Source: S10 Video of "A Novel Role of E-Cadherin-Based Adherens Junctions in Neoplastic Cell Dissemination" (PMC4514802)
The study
The authors seed transformed rat epithelial cells sparsely onto a confluent monolayer of normal rat epithelial cells (IAR-2) in glass-bottom dishes, film them live, and test what E-cadherin-based adhesion between the two cell types does in the behaviour of the transformed cells.

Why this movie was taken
It is the E-cadherin interference condition, to be compared with a similar movie of the parental transformed line, IAR-6-1. The green cell is an IAR-6-1DNE cell (clone E10 in the matching figure): IAR-6-1 stably expressing a dominant-negative E-cadherin (W156A, first extracellular domain) designed to abolish adhesive E-cadherin binding. Green is GFP, labelling the transformed cell; red is mKate2, labelling the normal IAR-2 monolayer. Neither colour reports E-cadherin itself. Single panel, a confocal side view (vertical section; middle slice of a Y-stack): monolayer low in the frame, glass beneath it, medium above. The printed clock is in minutes, 0' to 190', 39 frames, so about 5 min per frame. Time since seeding at 0' is not stated; no scale bar in the frames.

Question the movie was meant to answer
How does a transformed cell expressing this E-cadherin mutant behave on a normal epithelial monolayer, in its shape and its position relative to the monolayer over time?

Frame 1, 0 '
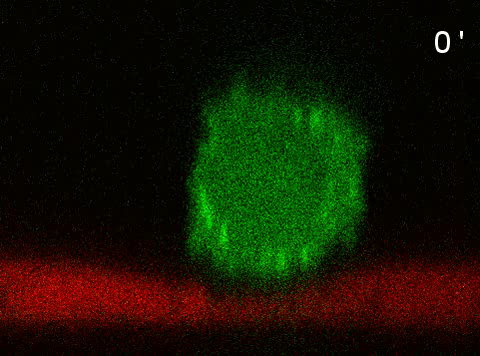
An IAR-6-1DNE cell has settled on the apical face of the IAR-2 epithelium but has neither spread over it nor entered it. Its GFP-filled body is tall and nearly spherical, with no flattened lamella at its base, as expected of a cell whose cortical tension outweighs its adhesion to what lies beneath. Brighter GFP patches at its margin are probably cytoplasm-filled folds or small blebs.

The mKate2-labelled IAR-2 sheet runs unbroken under it but is lower and thinner there, so the cell sits in a shallow dip. The normal cells may be indented by it, or it may rest over a naturally thin region or a cell border; one frame cannot decide.

In normal epithelia, E-cadherins on neighbouring cells bind by swapping a tryptophan between their outermost domains, and catenins link them to actin, so contacts can bear load. The free apical surface usually offers little to grip. An invader would need to hold on, generate traction and open junctions to reach the matrix and glass. The W156A mutant lacks that tryptophan and should interfere with adhesive binding. The experiment asks whether such a cell can still spread on the sheet or insert into it. Roundness alone does not show failed adhesion, since recently seeded cells are also round.

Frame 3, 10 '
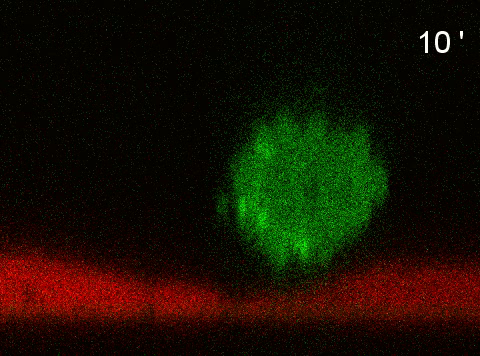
The IAR-6-1DNE cell is restless but gains no hold on the epithelium: its surface keeps remodelling while its body stays round and above the IAR-2 sheet. Lobes and notches around its margin rearrange between time points, and by 10' a faint GFP-containing bit sits just off one flank, probably a bleb or ruffle joined to the body outside this section. Cortical actomyosin contraction, with local membrane release or actin-driven ruffling, could produce this turnover; none of it becomes a spreading lamella.

The body has also shifted sideways by roughly a sixth of its width, in two similar steps. The IAR-2 border beside it moves the same way by about a third as much, so part of the shift belongs to the sheet or the whole field; the rest suggests weak anchorage, although active crawling or drift could do the same. Its profile is about a third smaller at 10', which may mean it partly left the fixed section rather than lost volume.

The IAR-2 sheet remains unbroken. Its lowest part now extends out beside the cell's base, which modestly favours a pre-existing thin region over indentation by the cell, though slow recovery of the sheet is possible.

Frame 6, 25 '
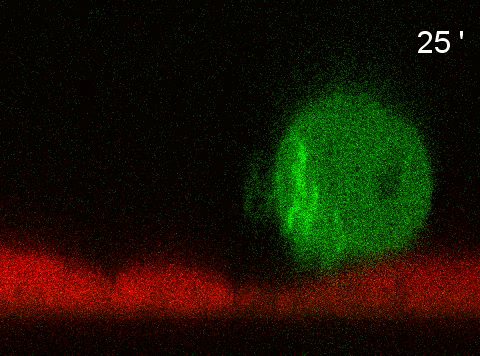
The IAR-6-1DNE cell probes the epithelium briefly but does not secure a foothold. By 15' its profile has broadened again, so the small section at 10' was not lasting volume loss, and a narrow GFP-filled process dips from its base toward the IAR-2 sheet. By 20' that process is no longer distinct, and no lamella or insertion has followed. Between 20' and 25' the whole body shifts by just under a quarter of its width, still round. So quick a move without spreading suggests few load-bearing contacts, as expected if W156A blocks cadherin binding, though rolling, crawling or medium drift could all cause it. The bright flank streaks and faint trailing veil are probably membrane folds or ruffles.

The thin region creeps the same way since 10' but by much less, and lags behind the cell, strengthening the case that it belongs to the sheet. A sharp mKate2 step there probably marks a border between two IAR-2 cells. Farther away, a notch deepens between doming neighbours, while the sheet stays continuous.

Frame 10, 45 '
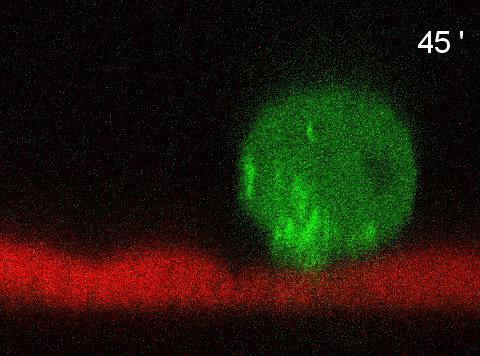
The IAR-6-1DNE cell now lingers over one spot and concentrates its surface activity against the epithelium, yet still neither spreads nor enters. Its profile shifts and broadens mainly by 30', then holds nearly still to 45'. GFP-bright streaks that ran along one flank come to cluster near the base by 40' and 45', around a blunt protrusion touching the thin part of the IAR-2 sheet. A GFP-poor area, perhaps a vacuole or the nucleus, stays on the opposite side, so the streaks probably reflect remodelling folds or ruffles rather than the body rolling over. A faint lobe beside the base at 40' is gone by 45', another protrusion that did not become a lamella.

Staying put could mean weak, non-cadherin attachment, or simple resting in the dip; GFP cannot distinguish these. The IAR-2 border beside the cell remains closed, and the distant notch becomes shallow again, so its earlier deepening was not a junction opening.

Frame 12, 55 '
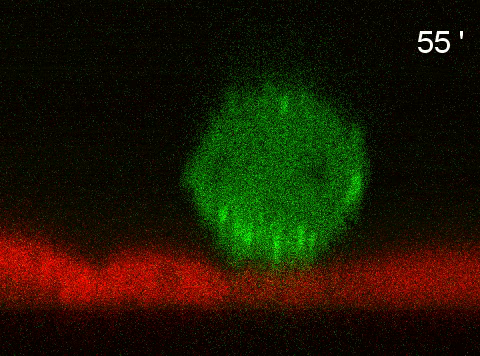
The IAR-6-1DNE cell is moving again, sliding along the epithelium by just over a quarter of its width, so its pause was not firm anchorage. The GFP-poor area keeps its place on the trailing side, which argues against simple rolling. Its foot on the IAR-2 sheet does not stay behind: by 50' foot and body have shifted together by about a tenth of the cell's width, and by 55' the base is broader and reaches toward the leading side. Weak attachment that slips, or is released and remade, could explain this, though passive drift remains possible.

At 50' a large GFP-filled lobe bulges from the upper trailing side into the medium, and by 55' it has gone. It was probably a bleb, pushed out by cortical contraction where membrane detached, then retracted.

The base now rests near the IAR-2 border, with GFP-bright streaks spread along it, but the body stays round and the sheet continuous. A faint dark line in the sheet beneath the foot at 50' does not persist, so it is no evidence of an opened junction.

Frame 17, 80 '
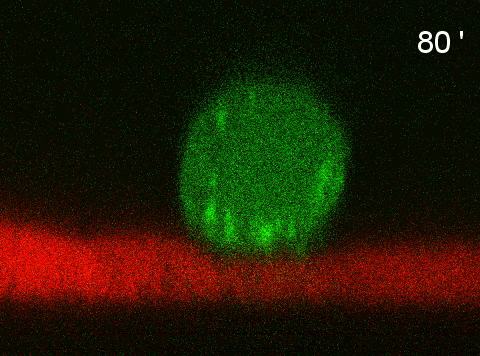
The IAR-6-1DNE cell sways on the epithelium without gaining ground. Its body moves about a tenth of its width back over the thin region by 60', reverses by nearly twice that by 75', then pauses. Its narrow foot at 60' gives way to a broader base by 65', consistent with short-lived contacts that never mature into spreading, though drift could also sway it.

The cell also calms. Its margin is angular and peaked at 60', but smoother by 75' to 80', apart from a small flank bleb or ruffle visible only at 70'. Cortical tension probably now rounds it more evenly. GFP-bright streaks persist along the base and lower flanks, probably as folds or ruffles there rather than an invading front. The GFP-poor area disappears after 55', so it can no longer help rule out rolling.

The distant IAR-2 notch fills in and the border step beside the cell softens, suggesting normal cells are shifting or changing height. The sheet stays continuous, with the transformed cell still on top.

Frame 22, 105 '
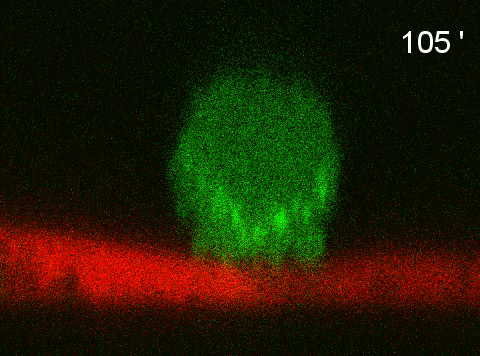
The IAR-6-1DNE cell turns its protrusive activity back toward the epithelium and builds a broader foot, but its body stays raised above the sheet. It is smooth at 85', pushes out a narrow basal process by 90', and has separate blunt lobes by 95' as it slides back by about a fifth of its width. The GFP-poor area shows again on the trailing side at 90'. By 105' a squared skirt, a little over half as wide as the body, rests on the IAR-2 surface, while GFP-bright streaks arc above it, roughly along the former rounded base. Protrusions have probably merged or been replaced beneath the tense body, making wider contact without a thin, spreading lamella. Whether the foot grips, perhaps through non-cadherin adhesion, cannot be told yet.

Between 95' and 100' the whole IAR-2 sheet changes brightness pattern and height at once, its lower boundary jumps, and the transformed cell's profile grows by a third. This is most likely the section moving to a different slice of the same cells, so the brighter IAR-2 region now under part of the foot need not have moved there. The skirt itself widens after that jump, between 100' and 105'. The sheet remains continuous, with no sign of insertion.

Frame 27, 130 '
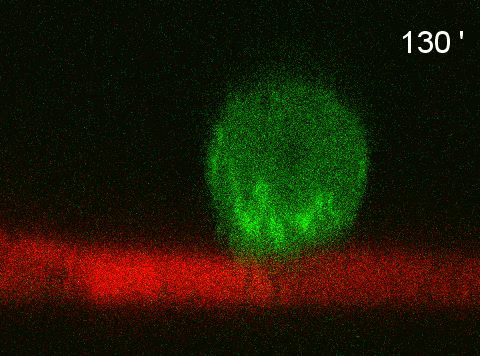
The IAR-6-1DNE cell loses its broad foot and rounds up again, so the widened contact did not mature into spreading. By 110' the squared skirt has drawn in to a narrow base while the upper body bears short peaks; by 115' these are gone and the body is smooth. Cortical contraction probably pulled the protrusions back because too few contacts held them down, as expected if W156A blocks cadherin binding, though the movie cannot show the bonds.

The body moves forward until 115', slips back by 120', then advances again to a net shift of about a fifth of its width. The IAR-2 border beneath advances the same way by over half as much, so the sheet may carry the cell for much of this distance, or both may drift; the back-and-forth swaying on top is the cell's own, consistent with weak attachment. The GFP-bright streaks survive the skirt's loss and stay just inside the rounded base, so they were not simply part of the skirt; basal folds or GFP-rich cytoplasm remain possible.

The brighter IAR-2 region persists, and its border with the dimmer neighbour lies under the cell's base. Even above this probable junction, the transformed cell opens no visible gap and does not insert.

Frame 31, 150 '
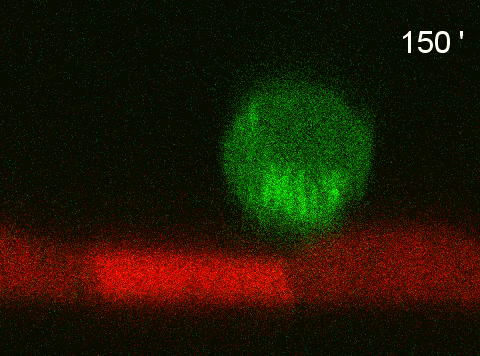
The IAR-6-1DNE cell probes the border between two IAR-2 cells, then withdraws and ends with less contact than before. At 135' its base tapers to a small forked tip at the border, and at 140' a narrow process still points there while a blunt lobe reaches down onto the brighter neighbour. By 145' the process is gone and the lobe has joined a squared trailing foot; by 150' this too has retracted. The body sways back about a tenth of its width, then forward again, with little net gain.

By 150' the rounded base clears the brighter IAR-2 cell and lies close only to the flank of its dimmer neighbour, which has domed upward. Protrusions evidently form and reach a junction, so what is lacking is probably durable grip, as expected if W156A prevents cadherin binding; a contact outside this section could remain.

The border sharpens without opening. The neighbour's doming may reflect its own contraction or movement, and could help lift the cell, but the cause is not visible.

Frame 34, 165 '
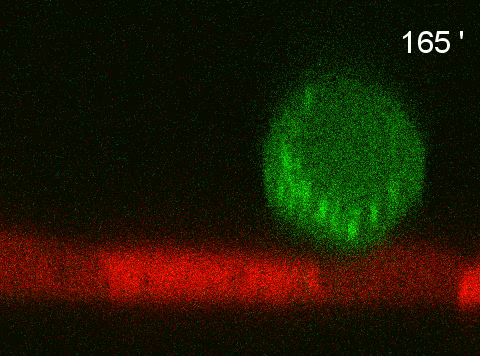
The IAR-6-1DNE cell makes another foot on the epithelium, loses it, and moves on still rounded. At 155' its upper margin is angular and its base tapered; by 160' a blunt skirt reaches down to the brighter IAR-2 cell near the border. By 165' the skirt has gone and the smooth body has moved forward by about a fifth of its width, the fastest step here. Cortical contraction may have detached a weakly held foot, as expected with cadherin binding impaired, though drift remains possible. GFP-bright streaks stay along the base and trailing flank, so the body has probably not rolled far.

The brighter IAR-2 cell's leading edge lies much farther under the transformed cell at 160' than at 155', while its rear edge hardly moves; it then partly retreats. The domed neighbour lowers by 165' and another bright cell appears beyond it. The jump at 160' comes with a larger profile of the transformed cell, so a shift of the section is at least as likely as fast sliding or reshaping of normal cells. The transformed cell sits slightly lower as the dome subsides, fitting passive support from below rather than insertion; the sheet remains continuous.

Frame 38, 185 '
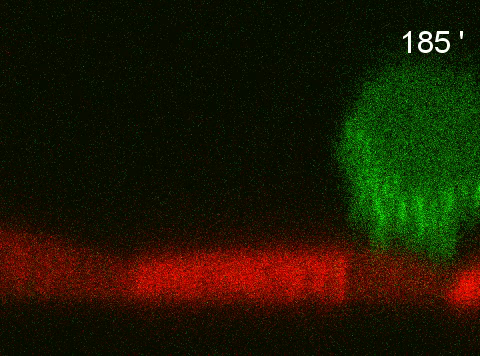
The IAR-6-1DNE cell breaks away from one narrow contact, makes its largest recent move and puts down a new foot, still without spreading or inserting. It slips back slightly by 170', then forward with a narrow process touching the dimmer IAR-2 cell beside the border at 175', where its smaller profile suggests it partly left the section. That process is gone by 180', and by 185' the body has moved on by just over a quarter of its width, partly out of view, over a broad lobed skirt. Protrusion followed by contraction and slippage would explain this, as expected with cadherin binding impaired, though drift remains possible. The body rides as high over the glass from 170' to 180' as it did above the dome, so the dome was not needed to hold it up.

The brighter IAR-2 cell shifts the same way at both its edges, while the next bright cell edges slightly toward it, so the dimmer region between them narrows. Normal cells are therefore probably moving or reshaping rather than the whole field drifting. The transformed cell travels well over twice as far as they do, so the sheet cannot simply be carrying it. Its new foot sits low over the thinned dimmer cell, near another border, but dim mKate2 signal still continues beneath it.

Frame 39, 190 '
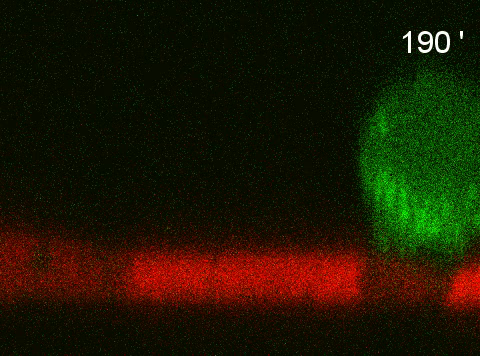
The IAR-6-1DNE cell ends the movie still rounded on top of the epithelium, with its newest foot remodelled rather than withdrawn. The separate lobes of 185' have merged into a curved, GFP-bright base, and the streaks now follow that curve. A fainter skirt still spreads beneath it, no narrower in view than the earlier foot and just as close to the glass. The trailing edge advances by about a seventh of the cell's width. Cortical contraction may have drawn in the sharp lobes, but with part of the cell out of view the fate of this last contact is open.

The brighter IAR-2 cell extends its leading edge while its rear edge stays nearly put, and the next bright cell hardly moves, so the dim region beneath the transformed cell is squeezed further, mainly from one side. Dim mKate2 signal still bridges it: the normal cells close in below rather than parting.

Over 190 minutes the cell made and mostly lost protrusions, even at borders, without visibly spreading or inserting. This fits a need for E-cadherin binding to turn probing into durable grip, but only comparison with parental IAR-6-1 can assign the failure to the mutant.

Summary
To settle into an epithelium, a transformed cell must grip the normal cells' apical surface, turn protrusion into traction and open their junctions. Here the IAR-6-1DNE cell protrudes but never visibly completes the later steps. At 0' it sits round on a continuous IAR-2 sheet. It slides and pauses until 55', sending out short-lived processes and a probable bleb at 50'. By 105' it has built a squared foot, which is drawn in by 110' to 115'. It probes a border between two normal cells at 135' to 140', then rounds up at 150' with little visible contact. From 105' to 150' it gains no ground on the IAR-2 border beneath it, which creeps the same way. A foot at 160' is lost by 165'; another at 185' is reshaped but still broad at 190'. From 150' the cell travels most of its own width, about half of that relative to the border, ending round, on top and partly out of view. Cortical contraction probably pulls in weakly held protrusions. Beneath it the normal cells dome, extend and shift without parting.

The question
On a normal monolayer, this cell stays rounded and above the sheet throughout, changing its outline and wandering sideways without spreading or inserting. Frames at 0', 45', 105', 150' and 190' show this: even the broad foot at 105' carries a raised body, and mKate2 signal continues beneath the cell at 190'. In the matching side view of a parental IAR-6-1 cell, the body already sits deep in the sheet, a process is on the glass by about 65', and by 150' its foot under the sheet is nearly twice as wide as its body. The parental body also stays tall, so insertion and spreading on the glass separate the two, not roundness. In another movie of the study, IAR-6-1DNE cells spread and crawl on bare substrate, so they can spread where they can grip. The movie answers the descriptive question clearly for this cell and fits a need for E-cadherin binding. It remains one cell per side view, with unknown seeding time, different starting depths and no adhesion reporter. The section also jumps at 95' to 100', and the last frames cut off part of the cell. Attributing the failure to W156A needs more cells.

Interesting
1. GFP-bright streaks, scattered around the margin at 0', lie mainly toward the base from about 40' onward, even at 150' when contact is minimal. The cell may retain basal polarity without firm adhesion. Confidence is moderate; thickness and vertical blur could contribute. Membrane and F-actin reporters in full stacks would test it.

2. Broad feet form and retract within about 5 to 10 minutes (105', 145', 160'), sometimes followed by a forward move. This may be cycles of protrusion, failed grip and contraction. The cycling is well supported, its link to movement less so, since drift and sheet movement contribute. Myosin II or Arp2/3 inhibition, with beads to report flow, would separate these.

3. From 165' to 190' the dim region between two brighter IAR-2 cells narrows by about a third, mostly because one of them advances. Normal cells may be rearranging on their own, or responding to the transformed cell. The narrowing is fairly certain, its cause unknown. Tracking borders in stacks with and without transformed cells would decide.

